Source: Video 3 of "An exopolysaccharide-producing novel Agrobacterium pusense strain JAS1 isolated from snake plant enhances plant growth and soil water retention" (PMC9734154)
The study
The authors isolate a motile, rod-shaped, exopolysaccharide-secreting bacterium, JAS1, from leaf tissue cultures of the snake plant Sansevieria trifasciata. They characterise its growth and motility, and test what adding it does to snake plant, wheat and chickpea.

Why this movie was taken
It looks closely at root hairs of snake plants raised in tissue culture and primed with JAS1. In the paper's tissue-culture trial, rooted leaf explants received JAS1 at 10,000 CFU per ml and were examined 5 weeks later; whether this clip comes from that trial or time point is not stated. It is a single-panel light-microscope view, probably from the phase-contrast microscope listed in the methods. No fluorescent marker or stain is mentioned, so colours do not report a specific molecule. No untreated control is shown. Magnification, scale, frame interval and real duration are not given; many frames are repeats.

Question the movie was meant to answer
Are bacteria visible in this view and, if so, where are they relative to the root hairs, and do they move?

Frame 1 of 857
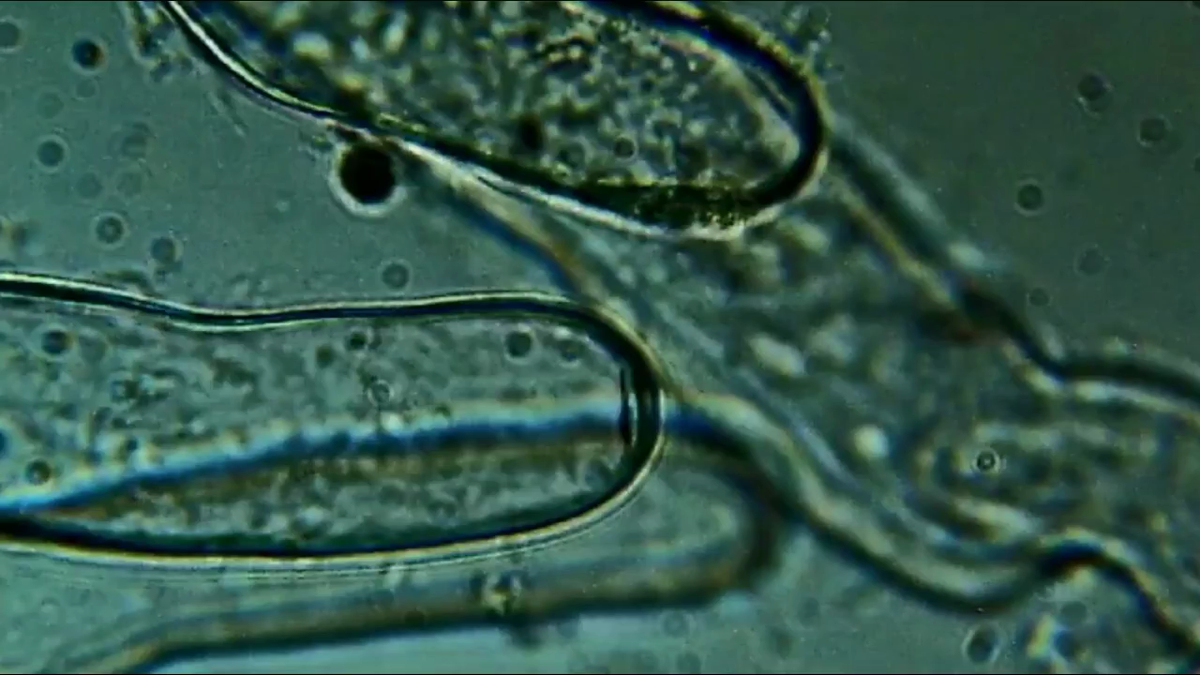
Root hairs are tubular outgrowths of single root epidermal cells; each lengthens by adding wall and membrane at its tip, while cytoplasm streams around a large vacuole. Hairs take up water and ions and release sugars, organic acids and mucilage. In other plants, these exudates attract flagellated soil bacteria such as *Agrobacterium*, which bind root hairs, often by one pole, and hold on with polysaccharide (PMC4046570). JAS1 is motile and secretes exopolysaccharide, so it could swim beside the hairs, stick to them or possibly get inside; the movie tests where bacteria lie and whether they move.

Several hairs overlap here at different depths, two with rounded, intact tips bounded by sharp walls. The upper one is packed with granules nearly to its tip, with a dense dark patch against the wall; the middle one holds finer, sparser grains. These could be organelles and cytoplasm, bacteria, or remnants of a dying cell. A blurred lowest hair lies at another depth: its upper edge crosses the middle hair and its lower edge runs beside it, with a compact cluster of bright and dark material over that edge. Fine material also clings outside the upper tip, perhaps mucilage or bacteria. The scattered ringed spots resemble out-of-focus particles rather than rods. One still cannot identify JAS1; independent swimming, jiggling in place or shared streaming would help separate these possibilities.

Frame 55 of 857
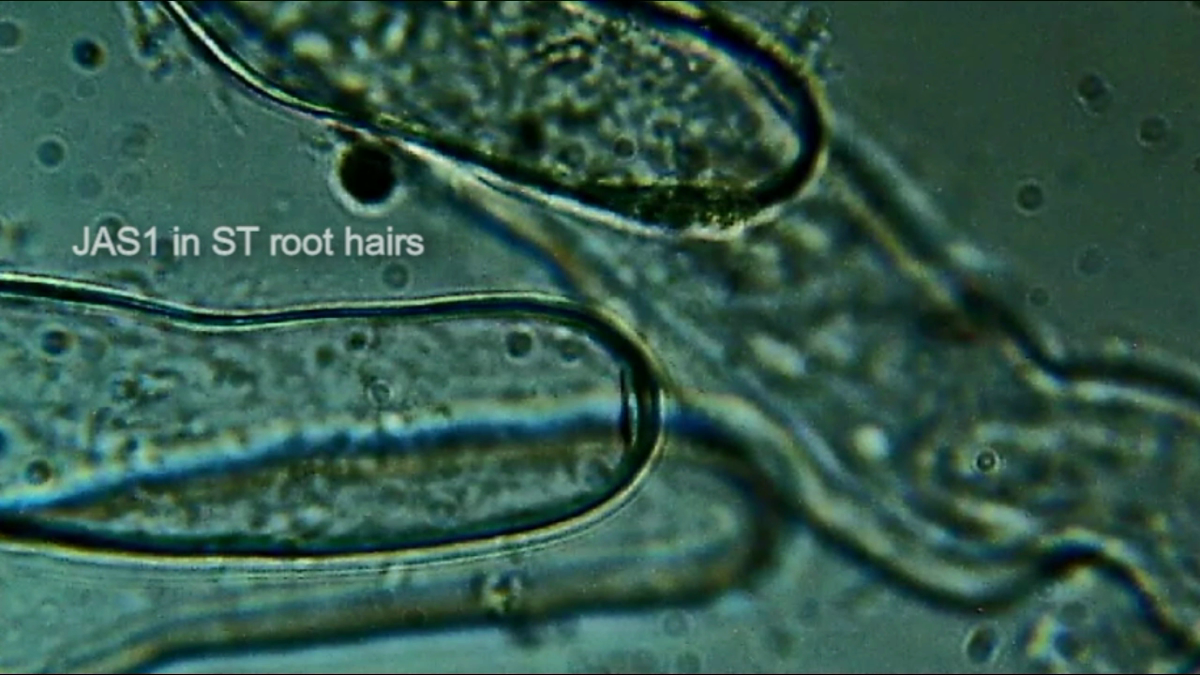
The root hairs and the material in and around them show no change at all. The granules packed in the upper hair, the finer grains in the middle hair, the fringe outside the upper tip and the cluster over the lowest hair all keep exactly their places and shapes. Complete stillness of even the finest grains is not expected of any live or watery specimen, where Brownian motion alone would stir loose micrometre-sized bodies. This stretch is therefore probably one held image behind the title, so the stillness does not show that streaming has stopped, that the hairs are dead or that the bacteria are attached or non-motile.

The authors' caption, "JAS1 in ST root hairs" (ST being *Sansevieria trifasciata*), places the bacteria in the hairs. That is their interpretation: nothing here yet separates JAS1 from organelles, or bacteria inside a hair from those lying above or below it. Granules moving independently within a hair's walls would be the useful evidence.

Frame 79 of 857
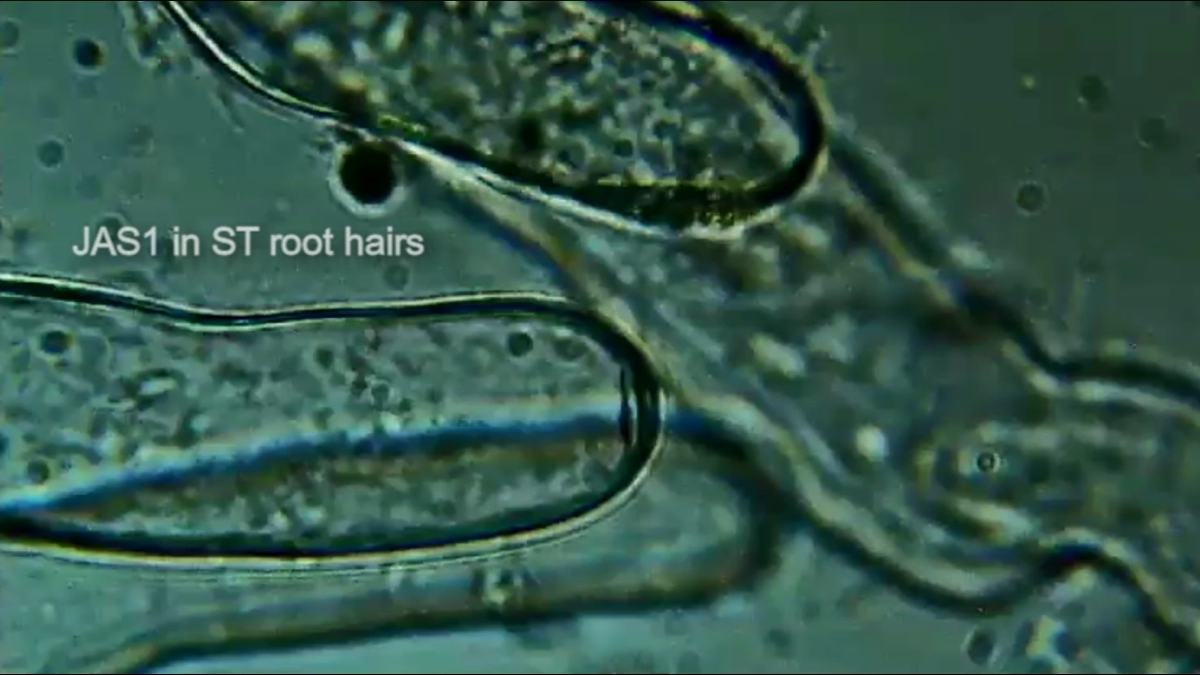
The small bodies in the middle root hair have been redistributed, while its wall and rounded tip have kept their shape and place. Dark grains now lie beside a ringed spot near the middle of the hair, where the contents looked smoother before, and the ring itself remains. The tip has not grown, so the contents moved, not the hair. The upper hair behaves differently: its packed granules keep almost exactly their earlier arrangement, as do the coarse bodies in the overlapping hair behind the tips. The cluster over the lowest hair has changed texture.

Brownian motion of loose particles, short swims by JAS1, or cytoplasmic streaming of organelles could each stir the middle hair. Some grains look rod-like, but mitochondria can too, and bodies above or below the hair would overlap it in this view. A motionless enlargement of the upper hair interrupts the sequence, so paths and speeds cannot be followed.

The ringed spots in the fluid and over the hairs have stayed put while grains moved, so many are probably stuck to glass or lie in the optics.

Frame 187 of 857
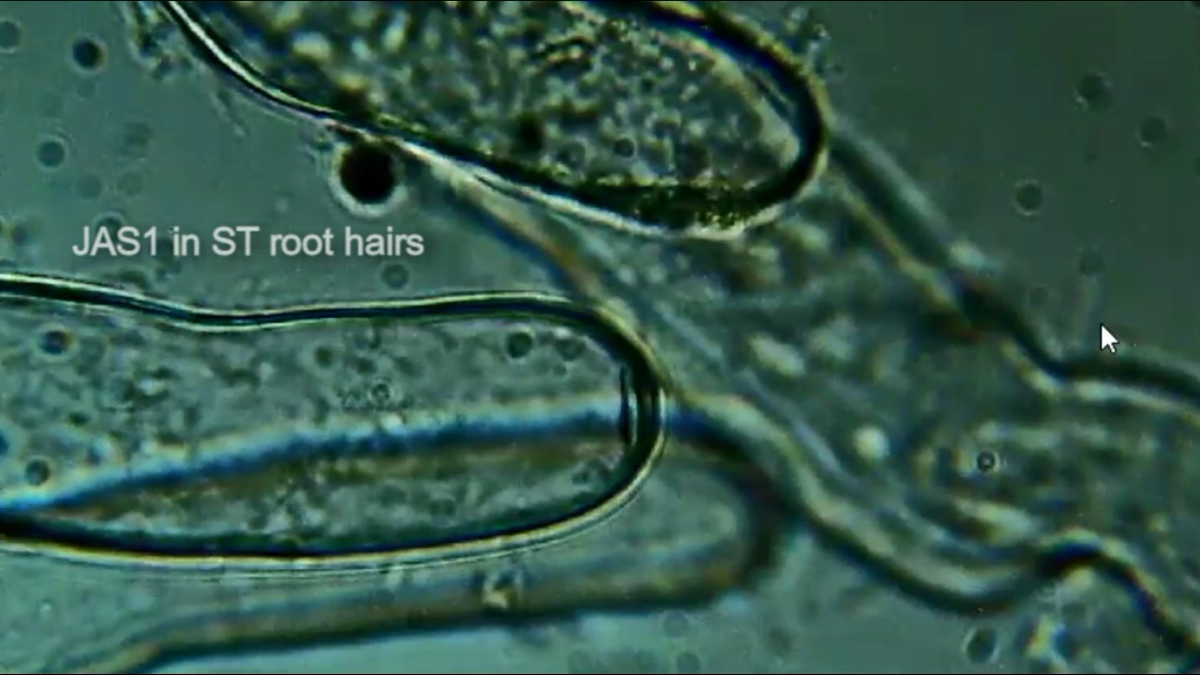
Small bodies in the middle root hair keep shifting locally, with no common flow along the cell. Dark grains beside a fixed ringed spot scatter, almost clear, then gather again on the side away from the tip, and grains near the lower wall change texture. A bright elongated body farther back stays in one place throughout, with only small changes of outline, so it is held there or is part of the cell rather than swimming. The wall and tip hold still, so this is not drift of the hair.

In living root hairs, streaming usually carries many organelles along shared tracks (in *Arabidopsis*, PMC3953408). Its absence here favours Brownian jiggling of weakly held bodies or short-range swimming by JAS1, though sparse sampling, with a new image only about every seven frames, could hide fast streaming. Grains cannot be matched one to one, so motility remains unproven.

The upper hair's granules, dark wall patch and outer fringe all stay put, as packed or attached material would.

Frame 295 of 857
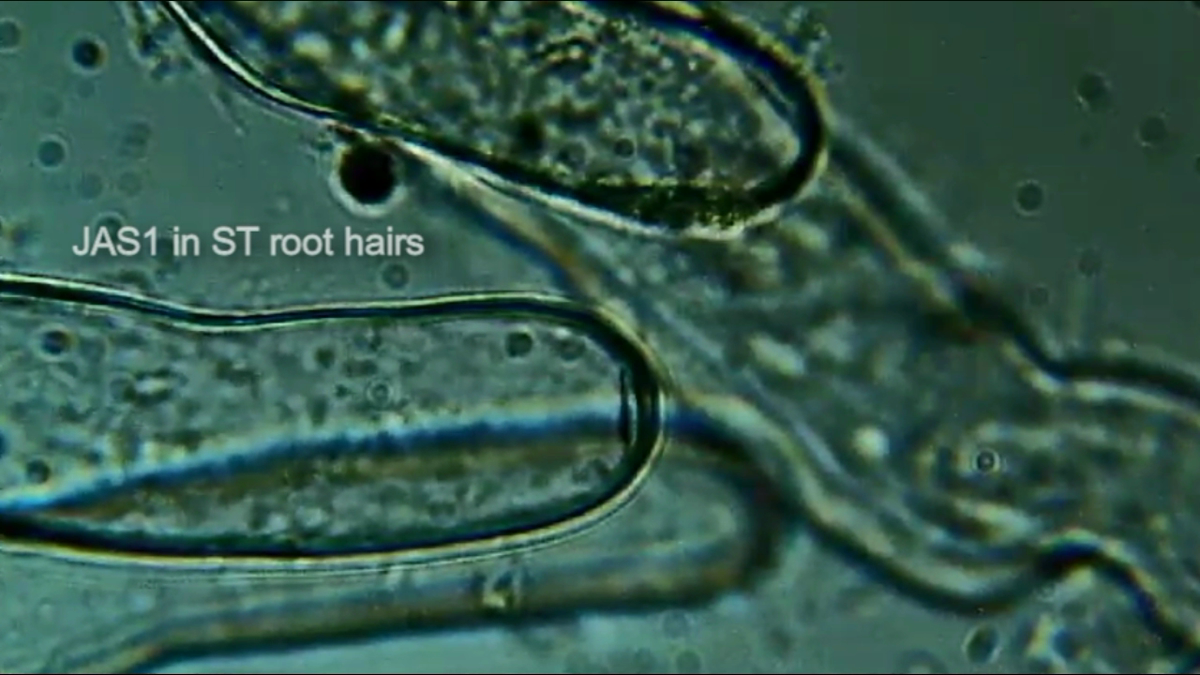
Small bodies in the middle root hair are still rearranging without any common drift along the cell, and this stirring is bounded by its wall. The fluid just outside shows far less change, apart from the cluster over the lowest hair, which shifts its bright and dark parts on the spot, and a small bright speck that jiggles in place. Grains loose in the surrounding fluid would not be expected to stop at the hair's outline, so most of these probably lie inside the hair, although that does not say whether they are bacteria or organelles.

The other hairs are a useful contrast. The upper hair's packed granules and the coarse bodies of the overlapping hair, including a bright globule, keep their places almost perfectly, so neither a shift of the specimen nor a change of focus explains the movement in the middle hair. Dense packing in the upper hair, or blur in the overlapping one, could hide or suppress finer motion.

The dark grains beside the fixed ringed spot regroup, while the bright elongated body farther back still holds its place. Much of the pattern survives, as it would if grains wobble about fixed positions; Brownian jiggling or very short swims fit, and no body follows a directed path.

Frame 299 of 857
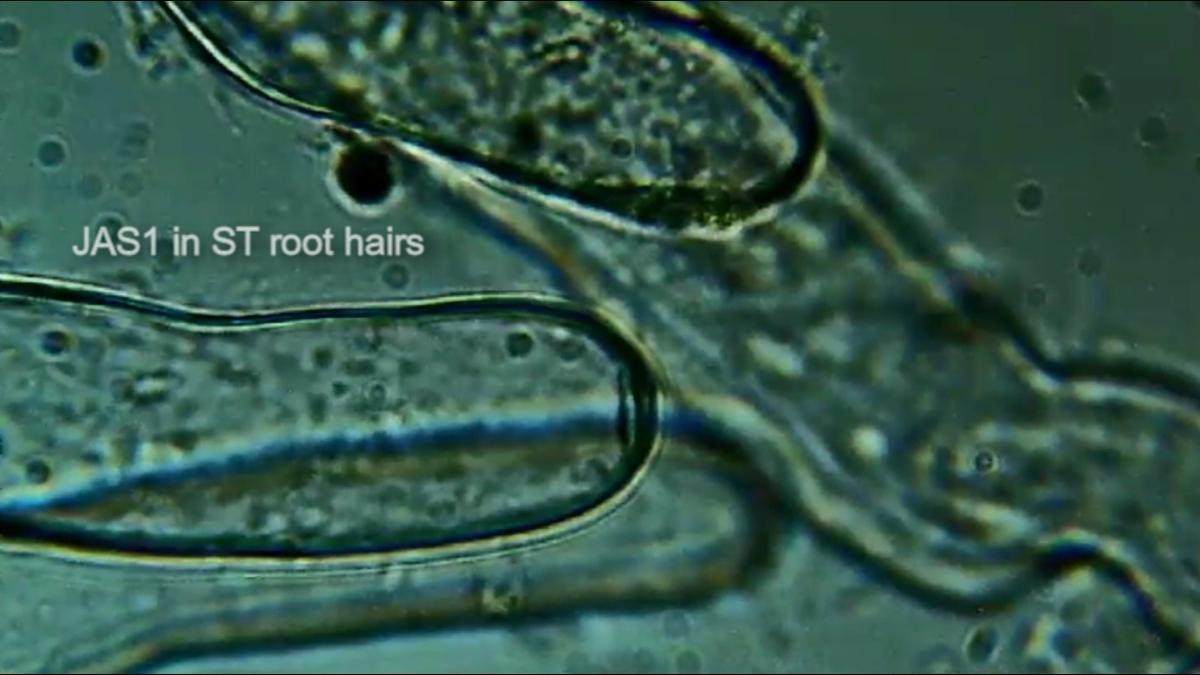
The root hairs shift together very slightly toward the bases of the two hairs with visible tips, in a single image step, while small bodies in the middle hair change little beyond that shift. The upper and middle tips, the overlapping hair with its globule, and the round dark body beside the upper hair all move in the same direction without changing shape, and the blurred lowest hair moves least. This is passive movement of the tissue or mount, not growth or retraction of a cell.

The ringed spots do not follow, including those that seem to lie inside the upper and middle hairs. They are therefore not contents of those cells and should not be counted as JAS1; they probably lie on the glass or in the optics.

Farther back in the middle hair, the bright elongated body is carried with the hair and keeps its outline, as would a body lodged in or on the cell. Nothing swims independently in so short a stretch, and the identity of the grains is still open.

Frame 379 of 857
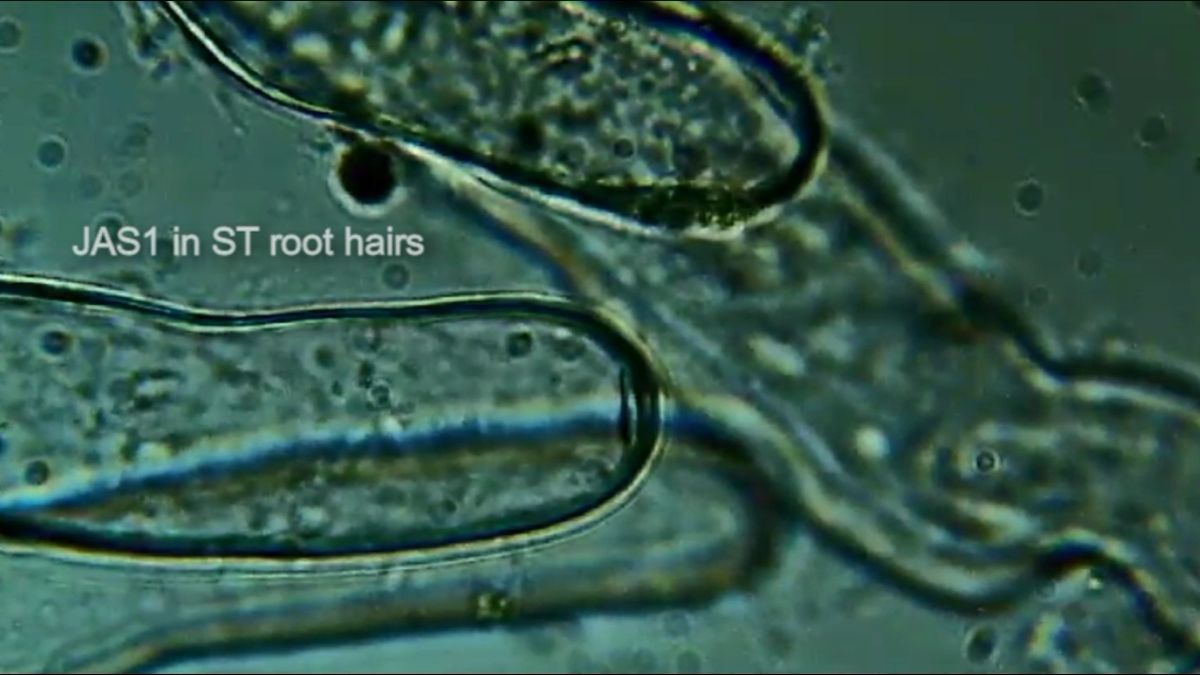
A few grains in the middle root hair can now be followed, and they stay confined rather than swim away. Two dark bodies beside the fixed ringed spot hold their positions for most of the interval, wandering by less than their own width; a third, oval one farther from the tip fades, and the one nearest the ring finally lengthens toward it. The bright elongated body farther back tilts slightly in appearance but stays in the same place.

Such short displacements suit Brownian jiggling of weakly held bodies, bacteria or organelles, in a crowded space such as cytoplasm. In other work, swimming *Agrobacterium* covers many body lengths per second, but the unknown timing prevents that comparison here. Non-swimming JAS1 thus remains possible.

The hairs shift back toward their tips almost at once, nearly cancelling the earlier passive movement, and then hold still. Over the lowest hair, the cluster darkens and shows several bright specks, as a loose clump turning would.

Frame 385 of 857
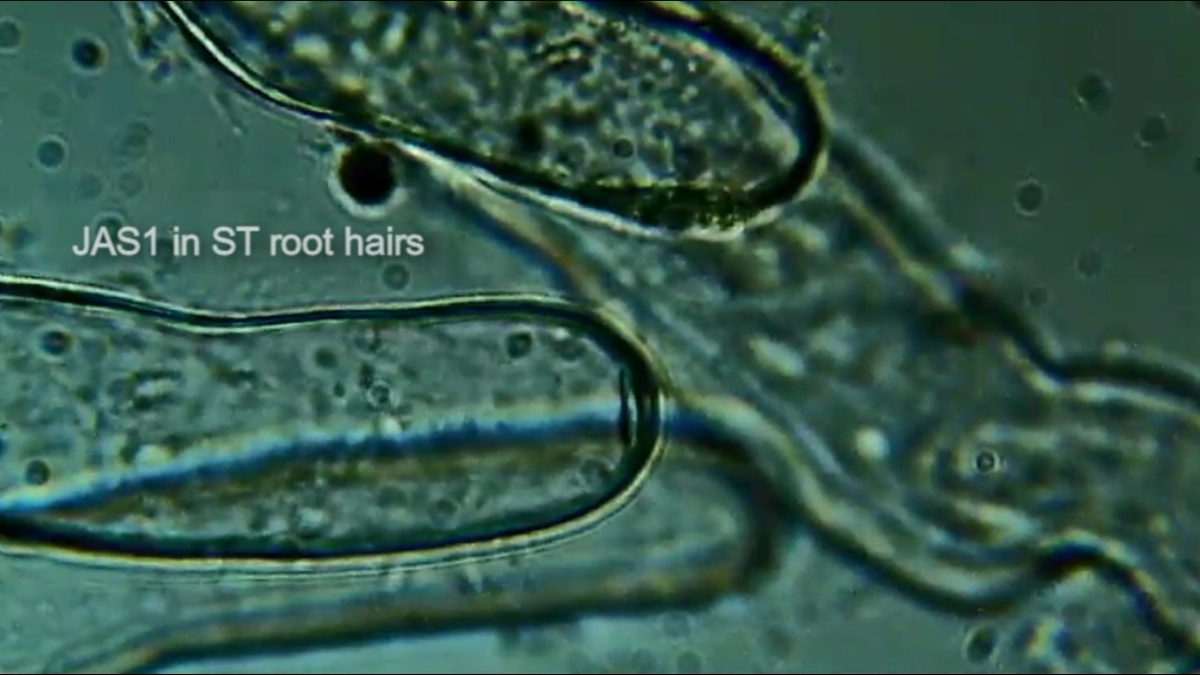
The cluster over the lowest hair's edge leaves that place in a single image step, while the hairs barely move. The dark patch with bright specks disappears and leaves the blurred wall intact; at the same moment a pale body with a dark border appears a short way off, between that edge and the middle hair's lower wall. The simplest reading is one loose clump that has moved and turned or changed depth, becoming bright where it was dark. A few JAS1 cells stuck together would fit, but so would debris on a flexible tether, and a single step shows no swimming.

The cluster is sharper than the lowest hair's blurred wall, so it probably lies at a different depth and only overlaps that wall in this view, rather than sitting on it.

In the middle hair, the grains beside the fixed ringed spot stay close together and the elongated body farther back keeps its place. One image step cannot show that JAS1 has stopped moving or that cytoplasmic streaming is absent.

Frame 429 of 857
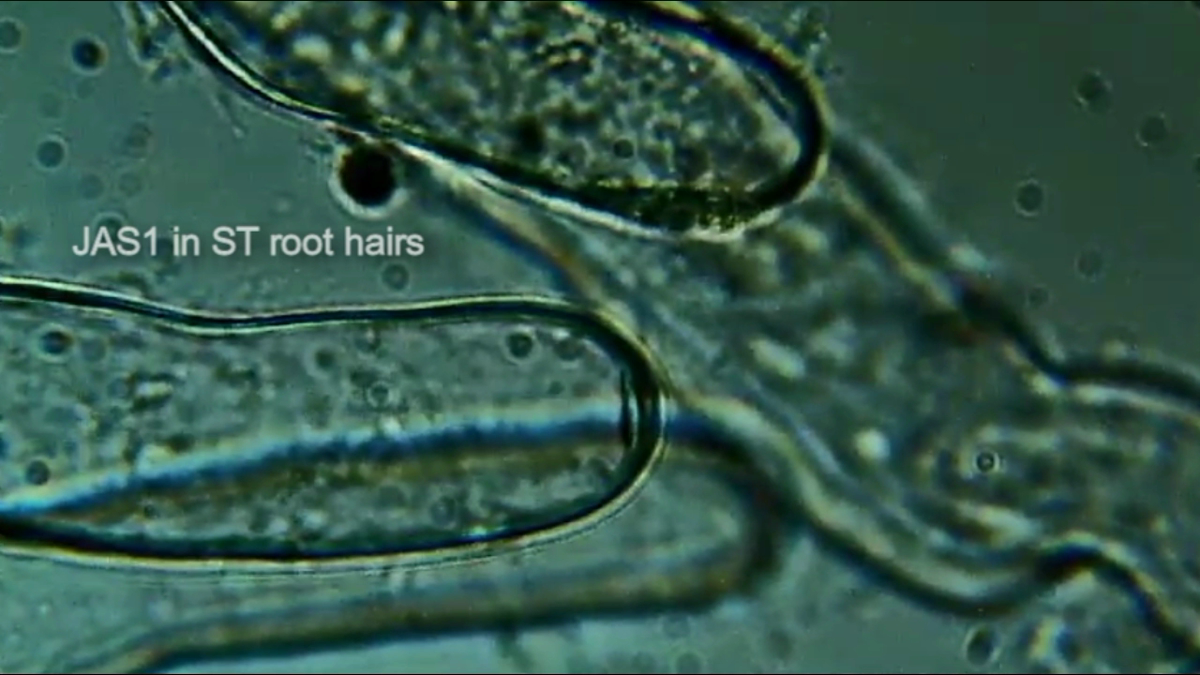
The bright body that appeared between the hairs now moves to the middle root hair's lower wall. It advances quickly at first, reaching the wall line within one or two image steps, then creeps on more slowly until it lies just within the hair's outline as a smaller bright spot against the dark inner line of the wall. The hairs move far less, so the tissue did not carry it. A motile or drifting clump of JAS1 meeting the surface would fit, but so would debris that sticks; its shape is unclear. It is unlikely to have pierced an intact wall, and more probably slid above or below the hair. Bodies outside a hair can thus appear within its outline, so position inside the outline alone does not prove entry.

Elsewhere within the outline, the dark grains beside the fixed ring spread and soften, while an oval dark body farther back sharpens, holds its place and fades. This still suits jiggling or tilting through focus, with no shared streaming.

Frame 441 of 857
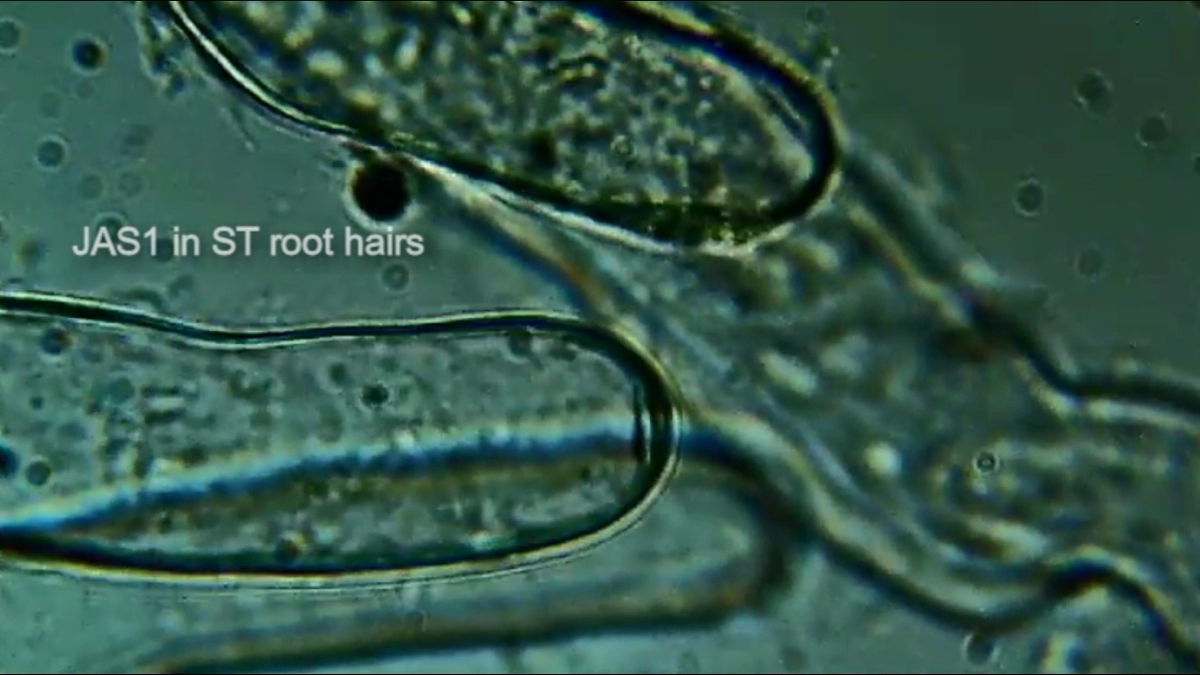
The root hairs are again carried passively: all of them, with the round dark body beside the upper hair, shift together obliquely toward the middle hair's tip in two image steps, the first the larger. Each keeps its shape, so a disturbance of the mount explains this better than tip growth. The spots near the middle hair's upper wall do not follow; the wall moves onto them, further evidence that they are not bacteria inside the cell.

The shift also tests what belongs to the hair. The dark grain that lay beside the fixed ringed spot is carried onto it, by just the distance the hair moved, and the bright elongated body farther back travels too. Both therefore lie in the hair or are held on its surface. The bright body just inside the lower wall is less tightly coupled: it hardly follows the hair toward the tip and becomes paler. The wall's sharp borders soften briefly and return, so blur contributes to that. No body shows a swim of its own, and neither attachment nor entry by JAS1 is established.

